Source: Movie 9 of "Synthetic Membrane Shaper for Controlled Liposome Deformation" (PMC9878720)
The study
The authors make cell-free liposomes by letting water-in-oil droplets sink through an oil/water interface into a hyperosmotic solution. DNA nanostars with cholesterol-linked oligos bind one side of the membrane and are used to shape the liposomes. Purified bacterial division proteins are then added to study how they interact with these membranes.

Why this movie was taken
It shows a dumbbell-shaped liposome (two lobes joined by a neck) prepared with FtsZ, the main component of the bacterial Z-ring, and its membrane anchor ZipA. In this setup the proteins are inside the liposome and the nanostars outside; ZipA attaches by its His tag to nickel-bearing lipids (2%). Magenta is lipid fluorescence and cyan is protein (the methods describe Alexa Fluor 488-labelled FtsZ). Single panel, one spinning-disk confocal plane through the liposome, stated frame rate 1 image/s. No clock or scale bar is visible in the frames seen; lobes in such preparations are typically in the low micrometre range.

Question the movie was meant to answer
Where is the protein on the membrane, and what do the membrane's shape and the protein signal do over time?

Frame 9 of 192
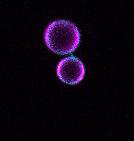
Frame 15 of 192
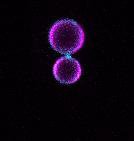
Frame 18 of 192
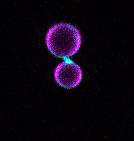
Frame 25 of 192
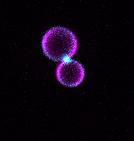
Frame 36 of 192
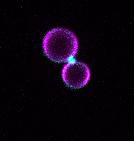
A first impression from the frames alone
The tether is rich in FtsZ but has little lipid signal along its middle. Frames: whenever the tether is extended (frames 6, 55, 71, 93, 142, 159) its middle shows strong FtsZ and almost no lipid, while the ends at the rims show both. The strand often runs roughly parallel to lipid-bright rim segments, so polarised dye excitation explains this poorly. Inference: if the tube simply carried FtsZ at the rim's density, its FtsZ-to-lipid ratio should match the rim, yet it is far higher. This suggests a very narrow tube densely coated with FtsZ, or a bundle filling its lumen. A filled neck would matter because it could block exchange between lobes and resist closure.

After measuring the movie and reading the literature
Lipid-poor, protein-rich tether is a thin tube
The bridge between the two halves of this one artificial cell shows bright protein and almost no membrane dye, as a membrane tube only tens of nanometres wide should when division proteins gather in it, and the source paper already measures that kind of enrichment.

What cannot be tested comes first: nothing in this movie measures the tube's width, whether its lumen is open, or whether membrane is continuous between the lobes. Those points are inferred. The data are one dumbbell.

The observation holds. In the 47 frames with the widest gaps, mid-tether lipid is below 40% of the rim peak in all 47, and protein exceeds the rim peak in 46. Integrated per length, protein is about five times the rim and lipid 0.015 of it. Compared only with rim running parallel to the tether, lipid is still just 0.16, so polarised excitation is not the cause; the first reader was right there. Re-encoding synthetic dumbbells with known lipid shows that compression hides small amounts but not large ones: the real values fit about 0-0.1 of the rim. A weak lipid peak on the tether may be real or a compression artefact.

This is what a thin membrane tube should look like, because its dye signal scales with radius. The authors' dye-exchange necks without protein, 26 +/- 23 nm, predict about 8% of rim lipid for an assumed 1 um optical section.

The second half of the interpretation, a dense coat or a filling bundle, is not needed. The cyan protein is most probably ZipA (Fig 5 label, Table S4). At the nominal 50 nM, the enrichment corresponds to roughly 140 ZipA per micrometre of tube, a few per cent of its surface. Real loading could be higher, so a plug is not excluded. Nor is a protein strand joining two separate liposomes, since no lipid bleaching was done on this object.

Evidence against my reading: the protein strand is broader than the rim (3.8 against 2.4 px), more than compression explains. It shifts about 2 px per frame, so blur is likely but unproven. In Movie 8 protein-bearing tubes carry plenty of lipid, and two of the three FtsZ:ZipA dumbbells in Figure 5 keep lipid at a short neck. The lipid-poor tether is therefore shown for one dumbbell only.

The paper already covers this. Its sorting-ratio equation is the neck-to-membrane protein:lipid comparison, reported as 13.2 +/- 9.2 over 30 dumbbells, and Figure 5d right shows an empty membrane channel at the protein bridge. FtsZ-coated extended necks are also known with FtsA. What remains is an experiment: bleach a lumenal dye in one lobe with protein inside.

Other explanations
1. Dense FtsZ:ZipA coat or bundle plugging the neck (about 10%). For: protein excess in 46 of 47 frames; broad strand. Against: molecule budget; FtsZ at 100 nM is below its usual ~1 uM critical concentration (established knowledge, not tested here). Surface concentration could still drive assembly. Deciding test, lumenal-dye FRAP with protein inside, cannot be run here.
2. Protein strand or aggregate bridging two separate liposomes, without membrane (about 10%). For: lipid compatible with zero; 19% of protein-free dumbbells did not show full lipid recovery (N=31). Against: proteins were encapsulated, both rims carry protein, the strand persists through the movie. Deciding test, lipid FRAP, absent.
3. Compression and black level as the whole cause (about 3%). Against: 50% lipid would read 36-42% and >=15% is inconsistent with the raw values at all qualities tried. It does bias low values.
4. Polarised excitation as main cause (about 1%). The rim varies about threefold with angle, but lipid is 0.16 of parallel rim and a tube averages dipole orientations.
5. Tether moved between sequential channels (about 1%). If so, missing lipid should lie elsewhere in the gap; summed over +/-10 px the excess is 11 +/- 9, against a simulated 126-187 for 0.3 of rim at qualities 75-95.

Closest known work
Nearest: PMC9878720 (opened), the source: same tether, protein:lipid neck ratio quantified. Left as new: only the remark that mid-tether lipid is 0-0.1 of rim in this one dumbbell, an expected size effect.
PMC4956757 (opened, passages): I-BAR tubes of ~50 nm; tube dye intensity normalised to the GUV scales with radius. Same optical logic, different protein.
PMC10520655 (opened, passages): protocol deriving tube radius from fluorescence.
PMC7527988 (opened, passages): FtsA-FtsZ inside liposomes gives extended FtsZ-coated necks; FtsA anchor.
PMC8175707 (opened, passages): FtsZ, also with ZipA, on ~0.47 um tubes pulled from GUVs; protein outside, tubes coil.
PMC7021675 (search result only): His-tagged proteins give dumbbells with closed necks.

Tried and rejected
First straightening by principal axis kept 10 frames and selected badly; replaced by midline cross-sections. Finite sorting ratios from this movie were discarded because the lipid denominator straddles zero. My earlier lipid limit of 0.15 was tightened to about 0.1 by the added compression calibration (a first attempt, a check, failed on a coding error). Quality 50 compression predicts more apparent lipid than seen even with none present, so it is a poor match. Strand width as evidence for a thick bundle: not accepted, because the strand moves a median 2 px per frame, but motion within an exposure is not measured. Change of tether/rim protein with time was not pursued.

